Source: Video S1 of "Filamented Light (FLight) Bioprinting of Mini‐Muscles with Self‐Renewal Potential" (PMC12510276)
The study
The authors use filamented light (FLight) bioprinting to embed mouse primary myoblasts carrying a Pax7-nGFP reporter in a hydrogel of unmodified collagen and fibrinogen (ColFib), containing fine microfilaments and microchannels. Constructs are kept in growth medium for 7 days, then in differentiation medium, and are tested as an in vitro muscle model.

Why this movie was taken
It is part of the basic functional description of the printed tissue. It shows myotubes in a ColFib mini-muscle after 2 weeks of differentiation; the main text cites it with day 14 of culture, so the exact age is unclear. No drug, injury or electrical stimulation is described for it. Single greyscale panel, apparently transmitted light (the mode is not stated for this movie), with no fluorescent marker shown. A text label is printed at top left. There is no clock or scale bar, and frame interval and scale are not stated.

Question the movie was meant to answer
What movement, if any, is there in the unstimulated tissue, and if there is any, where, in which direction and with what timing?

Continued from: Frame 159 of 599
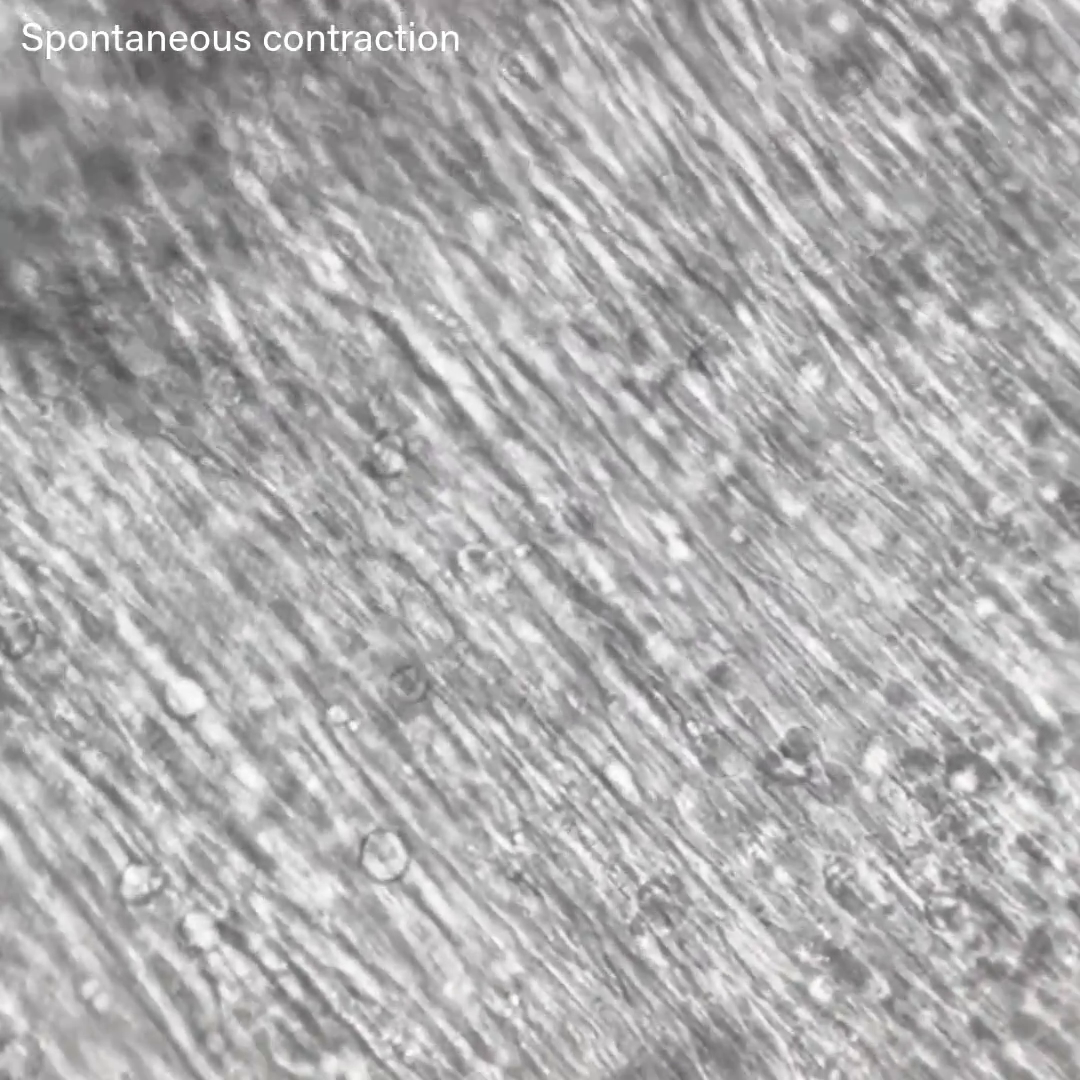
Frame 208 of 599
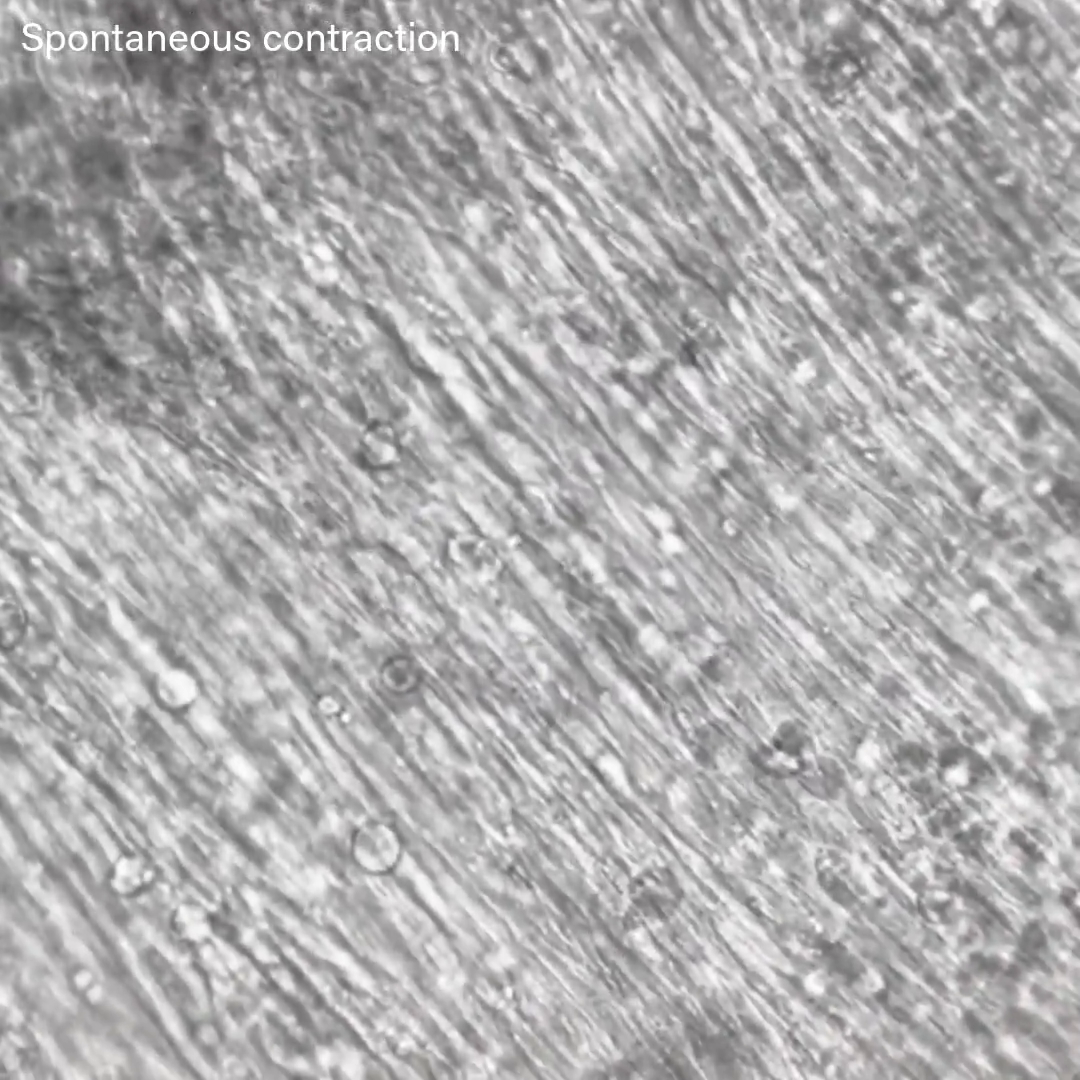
The tissue completes its relaxation, rests, then probably gives two separate twitches of similar size. Myotubes and rounded bodies settle near the darker corner and stay almost still for about ten frames, spring away along the strand axis by about half a large body's diameter, and return almost to rest. They then spring away again to a similar position and come back, nearly settled by the current frame. Each outward movement takes about seven frames and each return about twelve or thirteen, as expected if calcium release is quick and reuptake with matrix recoil is slower.

Because recovery between the two is nearly complete, neither adds to the other, unlike the close pairs earlier. Similar excursions suggest that much the same set of myotubes fires each time, although which ones generate the force is still unclear because neighbours move together.

From the previous frame to now, the far end moves somewhat less than tissue nearer the corner, so the strands lengthen slightly, favouring relaxation over stage drift. Fine detail drops as each pull starts and rebuilds gradually afterward, which fits compression rather than a depth shift.

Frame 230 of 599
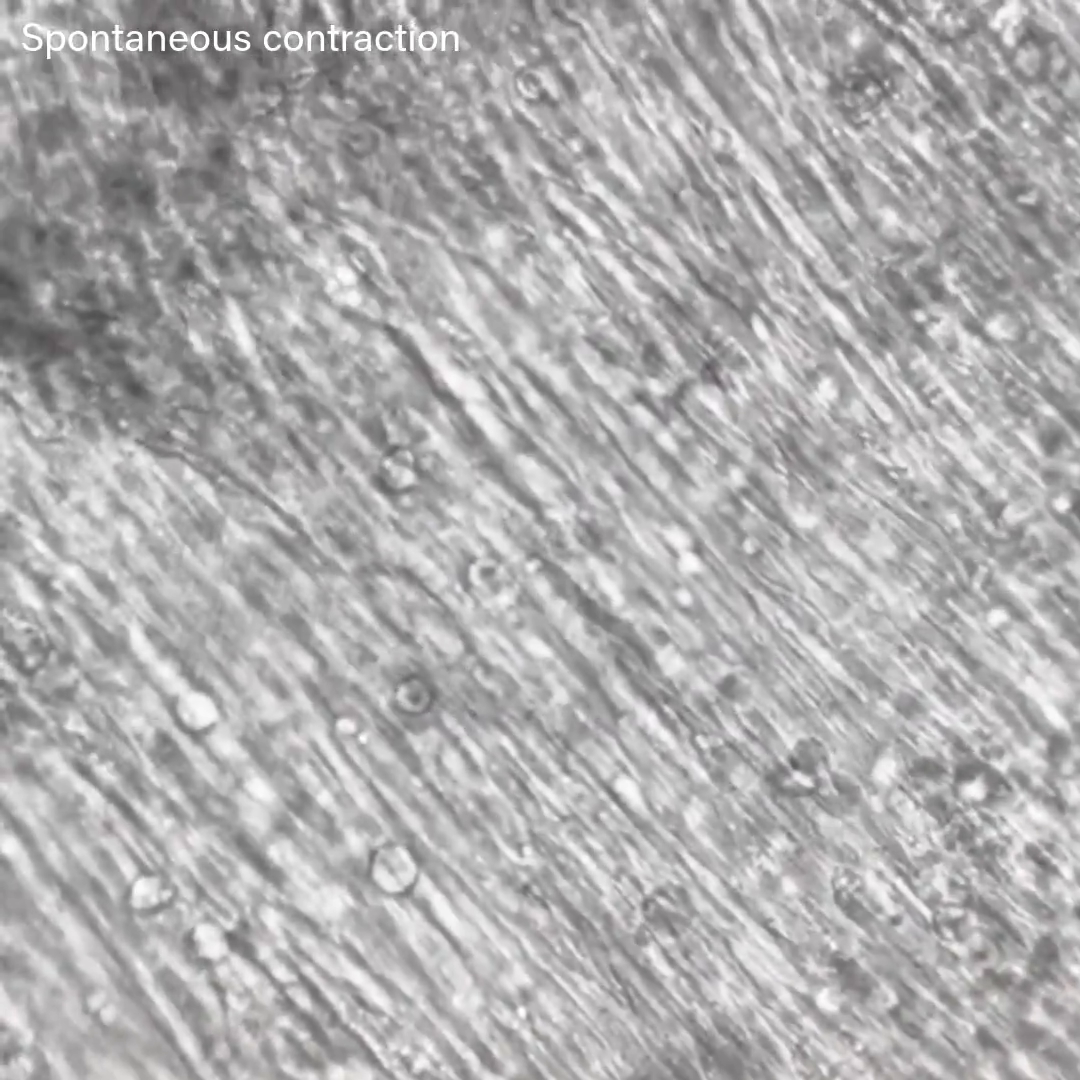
The tissue twitches again and is pulled out a second time before it has recovered. Myotubes and rounded bodies move away from the darker corner along the strand axis, return only about two-thirds of the way, then move away again, slightly further than before, by the current frame. The first outward movement takes only a few frames, whereas the incomplete return takes about eight, so the quick-pull, slower-recovery shape holds. The slightly greater second displacement fits a new firing added to force that has not yet decayed, though more myotubes joining in would look the same.

From the settled to the displaced state, tissue near the corner shifts by about two-thirds of a large rounded body's diameter and the far end about seven-tenths as far. The visible strands shorten by a little over one percent, again favouring contraction over stage drift, although no active myotube stands out.

Detail softens as each outward movement begins and partly returns while the tissue is still displaced, so compression blur is likelier than a sustained depth shift.

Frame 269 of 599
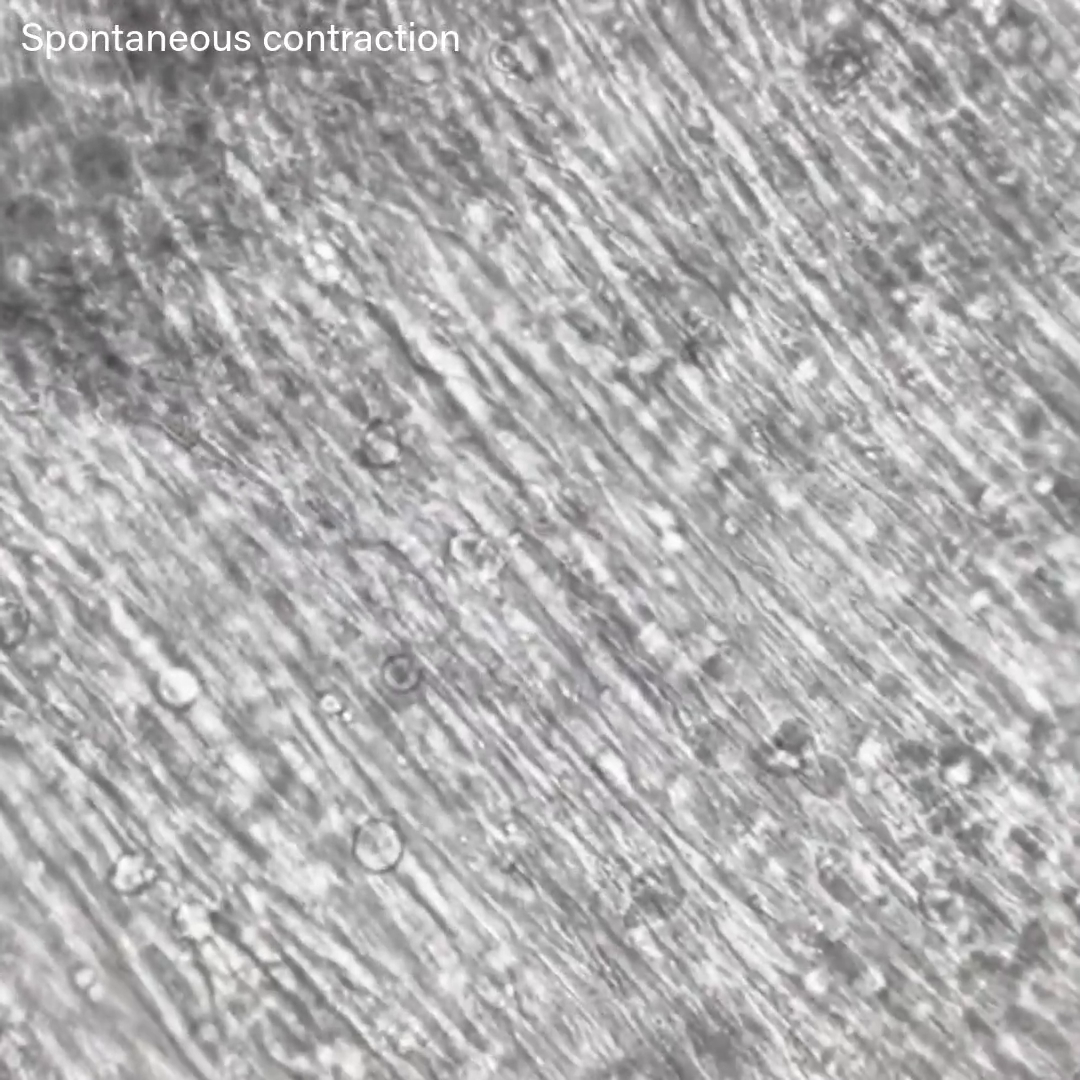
The tissue relaxes and is pulled out twice more, then recovers fully; it does not hold a contraction. From near full displacement, myotubes and rounded bodies return only about two-fifths of the way before a second pull takes them to the greatest displacement of this interval. They return about four-fifths of the way, and a third pull reaches slightly less far. The final return takes about twenty frames and slows toward the settled position. Pulls come about 11 to 14 frames apart, closer than most earlier ones.

The series resembles an unfused train: myotubes probably fire again before calcium has been cleared, so tension never fully decays between pulls. Where recovery was least complete the next pull went furthest, as summation would predict. The slowing tail fits calcium reuptake plus viscoelastic recoil of the collagen-fibrin gel.

The far end moves about seven-tenths as far as tissue near the corner, so the strands lengthen by a little over one percent on return, supporting relaxation. Neighbours still travel together, leaving the active myotubes and any electrical coupling unidentified.

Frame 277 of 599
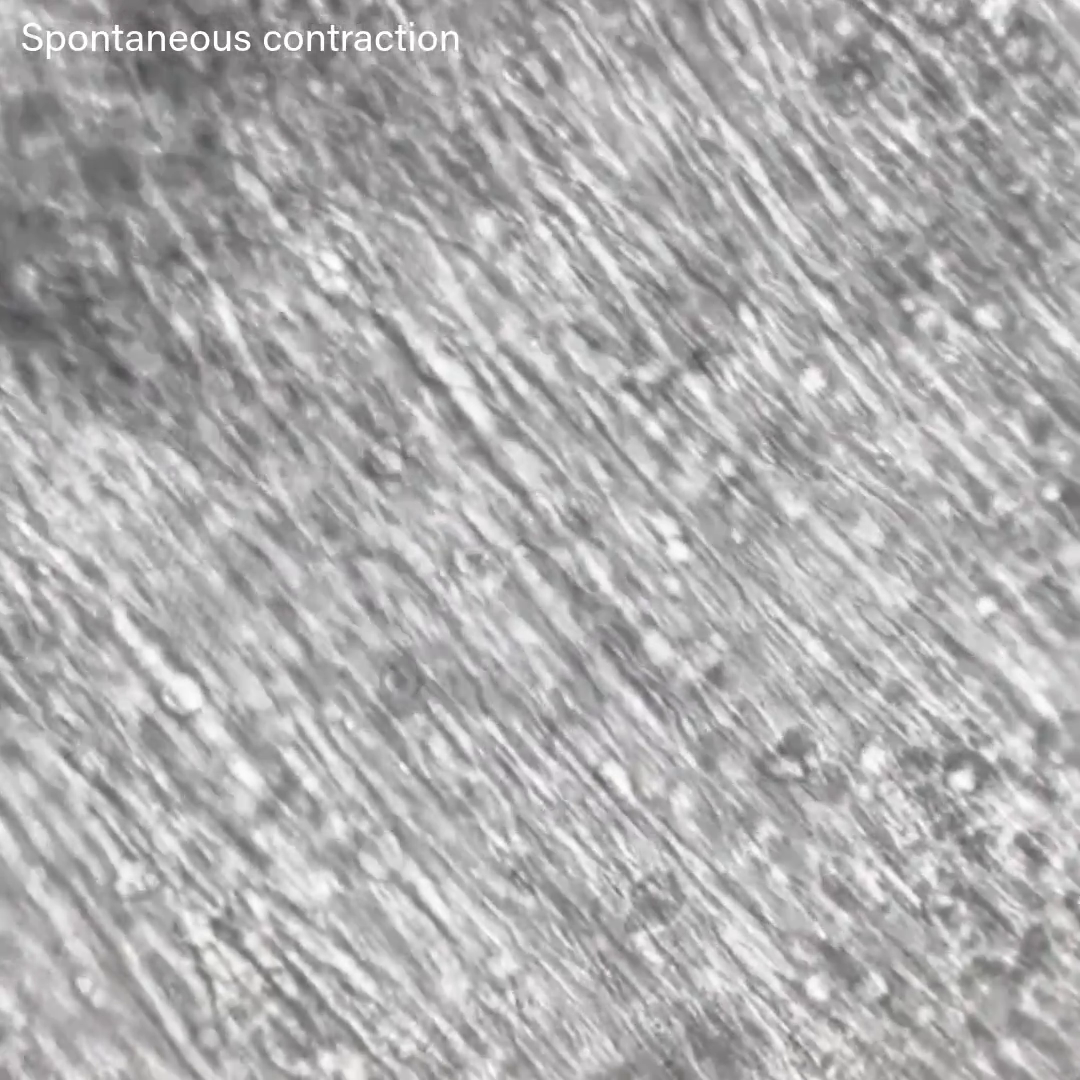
The tissue rests, then probably begins a new contraction. For more than half the interval, myotubes and rounded bodies stay nearly still in the settled position near the darker corner. They then start away from it along the strand axis, slowly at first and faster by the current frame. This pause followed by abrupt movement fits a quiet membrane that fires, releasing calcium and engaging crossbridges; sudden release of a pull held from the corner remains possible.

Tissue near the corner has moved between a quarter and a third of a large rounded body's diameter, the far end only about half as far, so the strands are shortening within view. That ratio is lower than at the earlier peaks, so the far end is probably also starting slightly later. Some of the visible myotubes are probably active, because a pull from beyond the far end alone would move that end most, though none stands out.

Rounded-body outlines fade as movement begins, again fitting motion or compression blur.

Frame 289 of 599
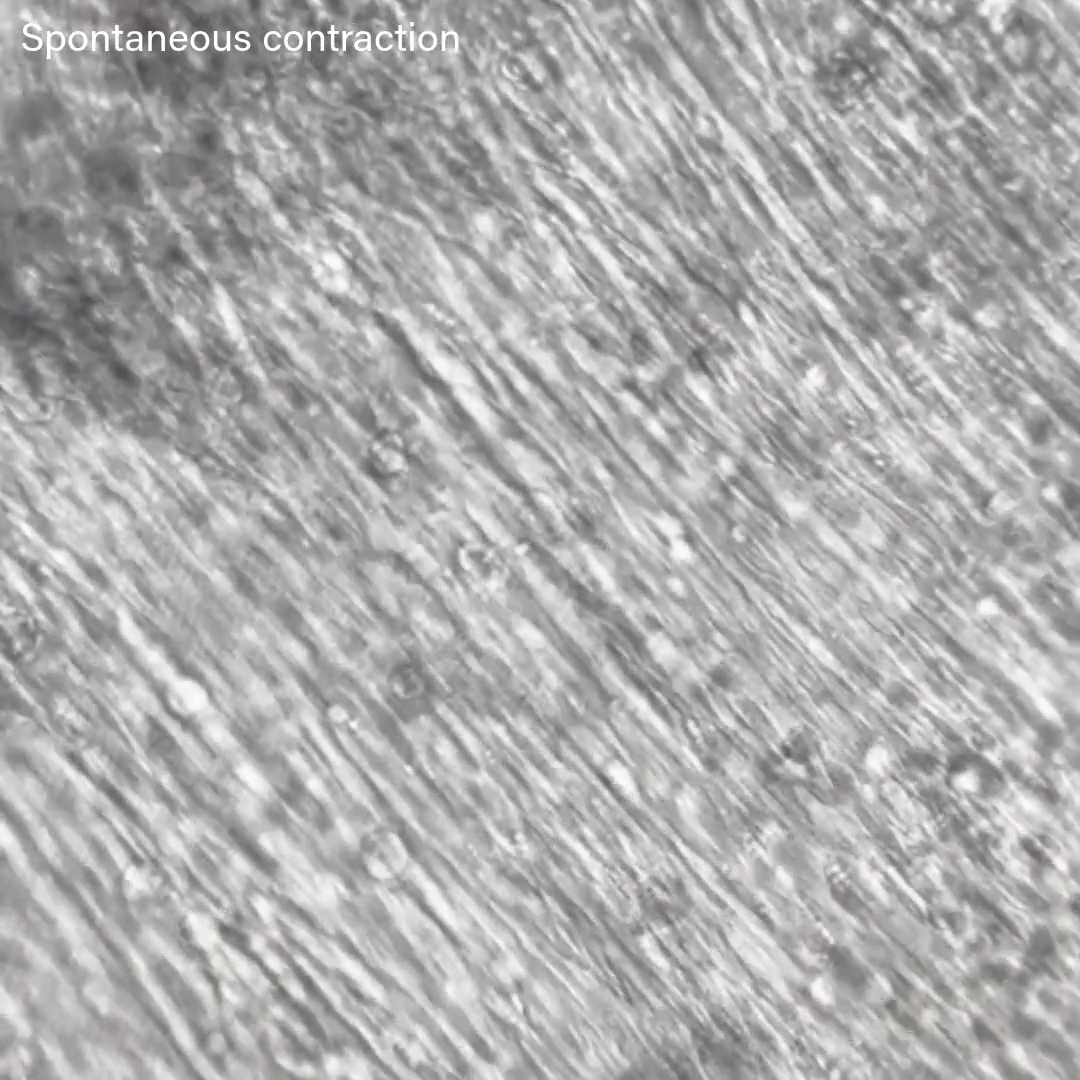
The contraction that began in the last frame continues and is probably relaxing by the current frame, but its course is partly hidden. Myotubes and rounded bodies move further from the darker corner for a frame or two, then appear to stop completely for about seven frames. Successive images there are almost identical, more so than when the tissue rests, so the recording has probably repeated frames; this is no evidence that crossbridge force was held against the matrix. The tissue then moves slightly further out and jumps back in one step. The largest displacement shown is close to that of ordinary twitches, and the true peak may be missing, so I cannot call this pull weak.

Compared with the previous frame, tissue beside the corner is back where it was, while the far end is displaced slightly further. The far end was still lagging early in the pull, and in an earlier twitch it also rose and fell a fraction of a frame late. A contraction spreading through the tissue or delayed transmission through a viscoelastic gel could do this, but row-by-row camera readout could contribute. No single active myotube stands out.

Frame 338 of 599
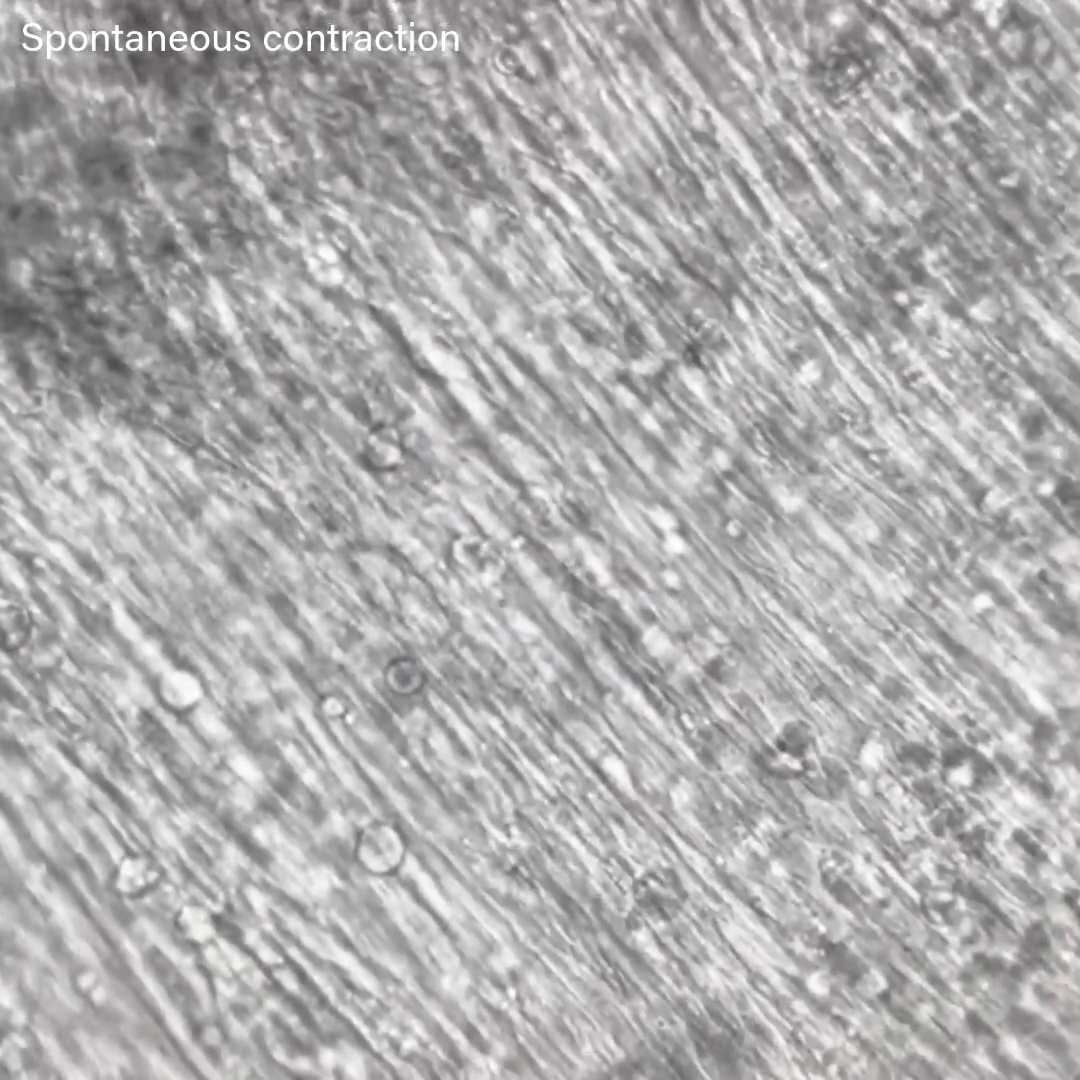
The tissue finishes relaxing, rests, then probably twitches twice and has almost recovered again. Myotubes and rounded bodies settle near the darker corner and stay there, creeping only slightly, for about a quarter of the interval. They spring away along the strand axis, return most of the way, spring away again to a slightly further position, and come back. Each pull carries tissue near the corner roughly 0.6 of a large rounded body's diameter, the usual size. Recovery between them is about four-fifths complete, so calcium has probably been largely cleared and the matrix has largely recoiled before the next spontaneous firing. These look like separate twitches rather than one sustained contraction.

The longer pause beforehand does not give a clearly larger pull, so rest does not visibly strengthen the response here.

The far end moves about seven-tenths as far as tissue near the corner and settles with it, so strands shorten and lengthen by about 1.2 percent within view. No single active myotube stands out.

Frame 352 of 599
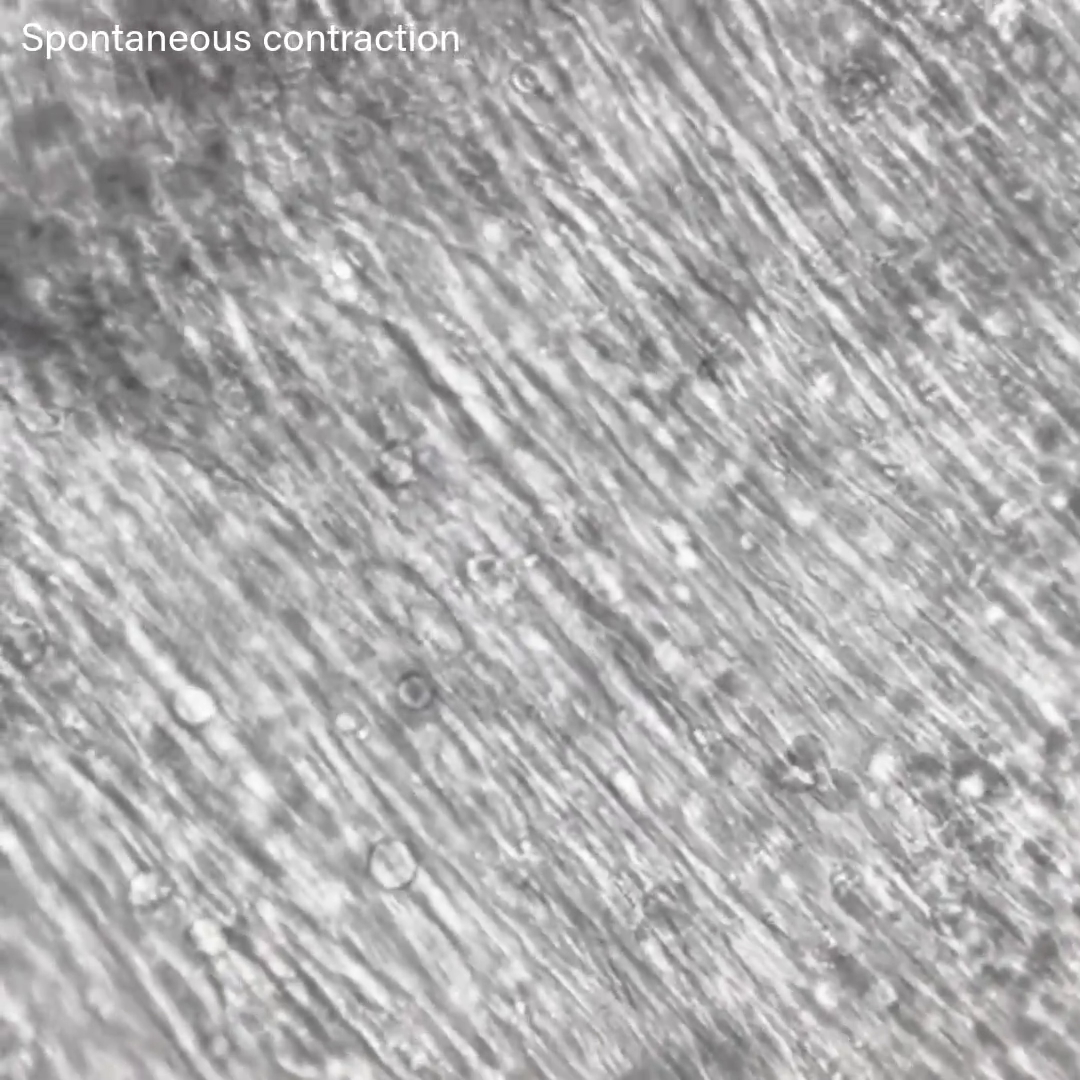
The tissue completes its relaxation, then almost at once gives another probable twitch. Myotubes and rounded bodies settle toward the darker corner, spring away along the strand axis over about seven frames, and peak after mid-interval. They then return about halfway, and the current frame suddenly shows them back near full displacement. That outward step is larger than in any ordinary twitch onset, and the image closely matches one from shortly after the peak. The current frame is therefore probably shown out of order rather than a new pull, and the exact shape of this relaxation cannot be read.

In the position shown, the displacement falls gradually along the strands, from about half a large rounded body's diameter near the corner to roughly seven-tenths of that at the far end. Bodies on widely separated strands follow the same gradient, so the visible tissue is shorter by roughly one percent. That suggests many myotubes pulling together or a few dragging the shared matrix; mechanical and electrical coupling remain indistinguishable.

Texture smears during the rapid rise, again favouring motion or compression blur.

